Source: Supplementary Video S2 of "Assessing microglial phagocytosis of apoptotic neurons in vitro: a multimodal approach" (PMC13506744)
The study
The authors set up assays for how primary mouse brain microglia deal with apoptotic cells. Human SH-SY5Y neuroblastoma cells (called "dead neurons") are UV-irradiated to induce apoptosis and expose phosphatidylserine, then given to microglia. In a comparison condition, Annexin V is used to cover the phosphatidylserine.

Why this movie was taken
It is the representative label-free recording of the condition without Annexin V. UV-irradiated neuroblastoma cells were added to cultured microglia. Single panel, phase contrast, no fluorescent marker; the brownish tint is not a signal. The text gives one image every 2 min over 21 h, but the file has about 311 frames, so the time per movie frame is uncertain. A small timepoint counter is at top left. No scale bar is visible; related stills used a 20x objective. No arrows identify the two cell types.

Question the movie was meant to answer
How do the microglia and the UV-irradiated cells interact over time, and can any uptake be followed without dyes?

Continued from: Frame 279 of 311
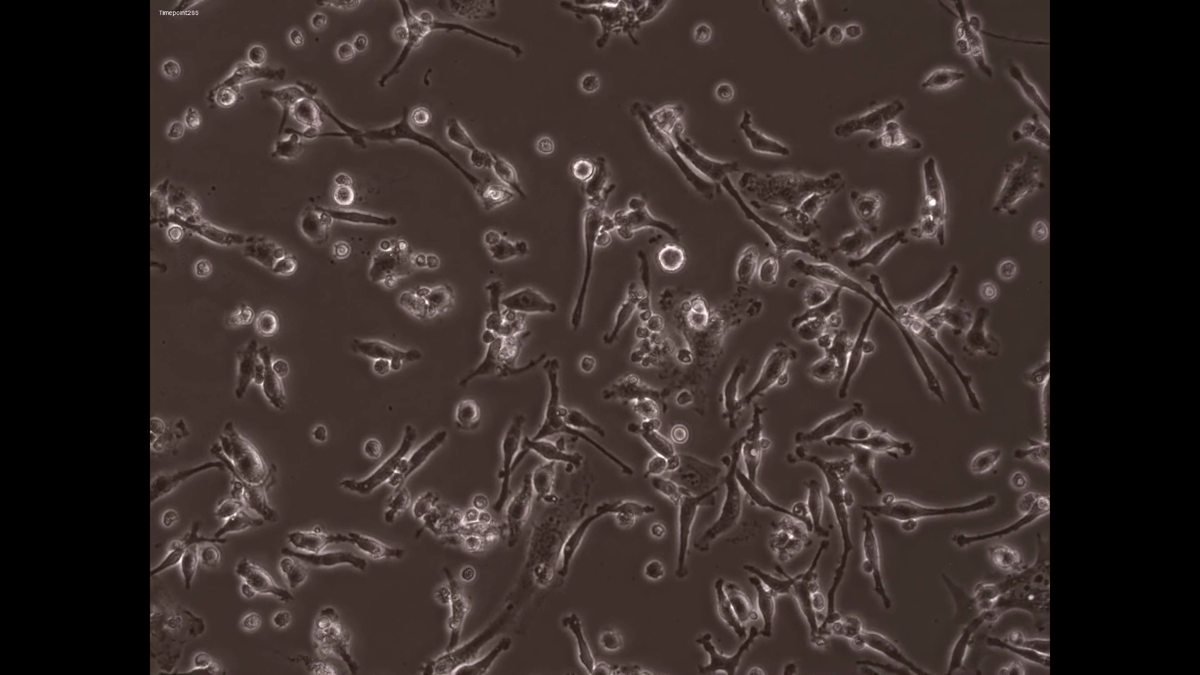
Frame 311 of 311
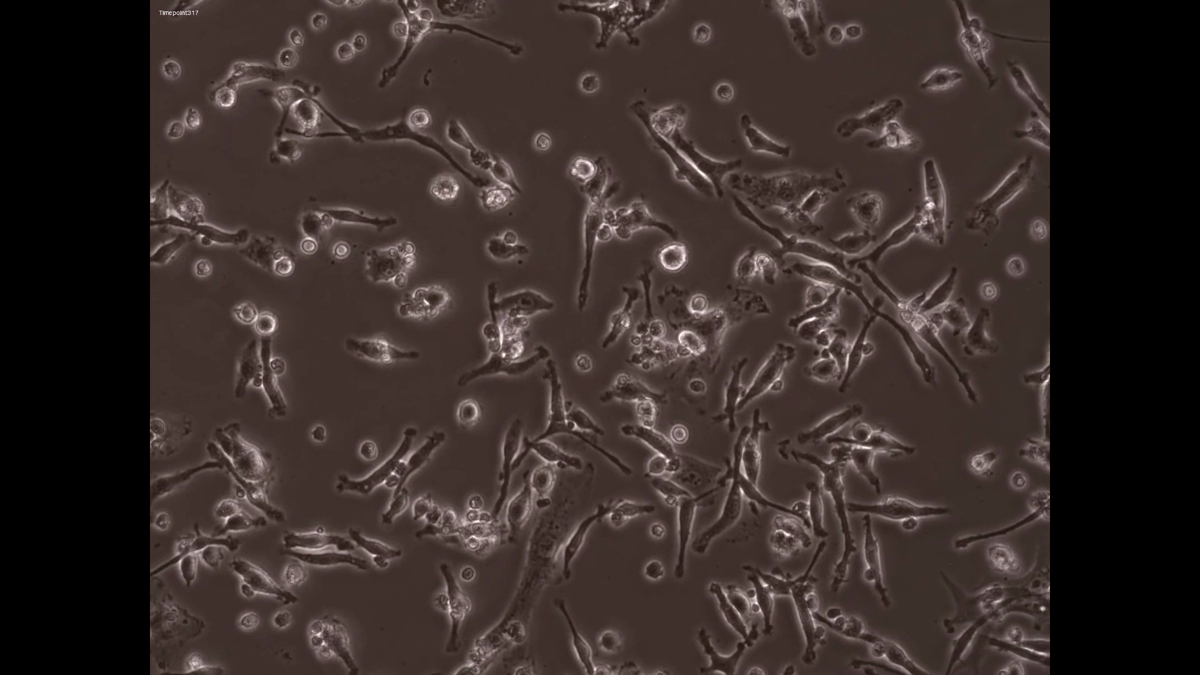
The final interval repeats the movie's main lesson: a lost outline is not a meal. The lens-shaped cell, now a short horizontal spindle, began with two outlined round bodies beneath it. They moved over the cell one after the other, could still be made out as rings there, and left its middle bright and granular at the end. Cup closure is possible, but these bodies have slipped into and out of the same outline several times, so overlap fits better.

In the ragged column, a dense granular body travelled about three of its own widths along the cell and stayed within the outline throughout. Retained cargo carried through the cytoplasm would do this; the cell's own nucleus or a body gliding on its surface could too. It remains a candidate because it has not reappeared outside.

The spindle that had rounded into a bright sphere lifted off with its small partner and floated away, so its rounding ended in detachment, and no division was seen.

Contact elsewhere remains superficial. Small bodies near a granular clump regrouped into a chain, then stuck to its flank with their outlines intact. The horizontal spindle shortened again, while a broad granular cell narrowed into a spindle, so protrusion and contraction continue. Many round bodies remain uncleared. Without dyes, the system reveals search, tethering and release, but cannot prove internalisation or acidification.

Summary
UV-damaged SH-SY5Y cells probably supply dying targets. From other work, microglia recognise exposed phosphatidylserine, partly through bridging proteins such as MFG-E8 (PMC3565973), engulf the cells in actin-driven, Rac1-active cups (PMC5380344) and digest them. The movie's counter reaches 317, so if it spans 21 h each count is about 4 min; at 2 min, halve these times.

Early on (frames 1–6, first 24 min), mostly rounded cells were loosely attached and reshuffled, with few spread phagocytes. By frame 64 (about 4 h), probable microglia had spread, polarised and gathered round bodies at their tips and flanks. By frame 148 (about 10 h), many were long spindles, alternately extending and contracting. Several cells that first looked like targets proved alive: three of the largest round granular cells of frame 1 spread (by frames 64, 104 and 131), a repeatedly blebbing cell flattened (frames 204–241), and the bright body on the columnar cell slid off and became a spindle (frames 220–279).

By the end, fewer round cells lay loose. A strict count of isolated round cells fell from about 40 to 13, and most of that fall came in the first nine frames, when clustering and drift dominated. Clustering, detachment, flattening and engulfment could all contribute. Many round bodies remained uncleared.

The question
The movie answers the question partly. The interaction is clear: probable microglia extend toward round cells, touch, pull and hold them, sometimes for hours, and sometimes lose them. Frames 36–40 show a direct capture by a spindle's tip. One round cell stayed beside the ragged column, with one gap around frames 77–88, until it blebbed, came off and vanished around frames 245–256, uneaten.

Uptake can be suspected without dyes, but not followed reliably. The clearest candidates failed when watched longer: the spindle's captured body was outlined again by frame 52, the columnar cell's bright body became a separate cell, and the lens-shaped cell's two bodies slipped in and out of its outline several times, so their last disappearance (frames 287–311) is weak evidence. A granular body travelling inside the ragged column (frames 279–311) is a remaining candidate. In the companion pHrodo movie, the signal is absent in the first frame and later lies in flat granular cells, some spindles and cell clusters, so uptake probably does occur in this assay. Cell identity is inferred, digestion is not visible here, and phosphatidylserine dependence cannot be judged from unlabelled outlines.

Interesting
1. The spread population shifted from compact, angular cells to long, often bipolar spindles (frames 6, 64, 148, 311). The companion Annexin V movie shows the same shift in its own field, so uncovered phosphatidylserine is probably not needed for it. This could be recovery after plating, microglial activation, or surviving SH-SY5Y cells growing processes. Elsewhere, primary microglia become bipolar on scratched, coated dishes (PMC4250916). The change is clear; its cause is not. Live-label each species, and film microglia without targets.

2. Several isolated round cells stayed in place and intact from frame 64 to the end, as did a large, bright-rimmed one. They may be unreached, not displaying phosphatidylserine, or quiescent microglia. Their persistence is fairly certain; the reason is a guess. Add a microglial label, a non-blocking phosphatidylserine sensor and a viability dye, then measure clearance against distance to the nearest phagocyte.

3. A few cells became very large, thin and granular: the ragged column, the central frilled cell and the vacuole-filled cell (frames 148, 311). The last two began as the huge round cells of frame 1. They could be cargo-laden phagocytes, fused cells or enlarged UV-damaged survivors. Their spreading is clear; their identity is uncertain. Stain nuclei, Iba1, LAMP1 and a human-specific antigen, with pH-sensitive target dye and confocal sections.

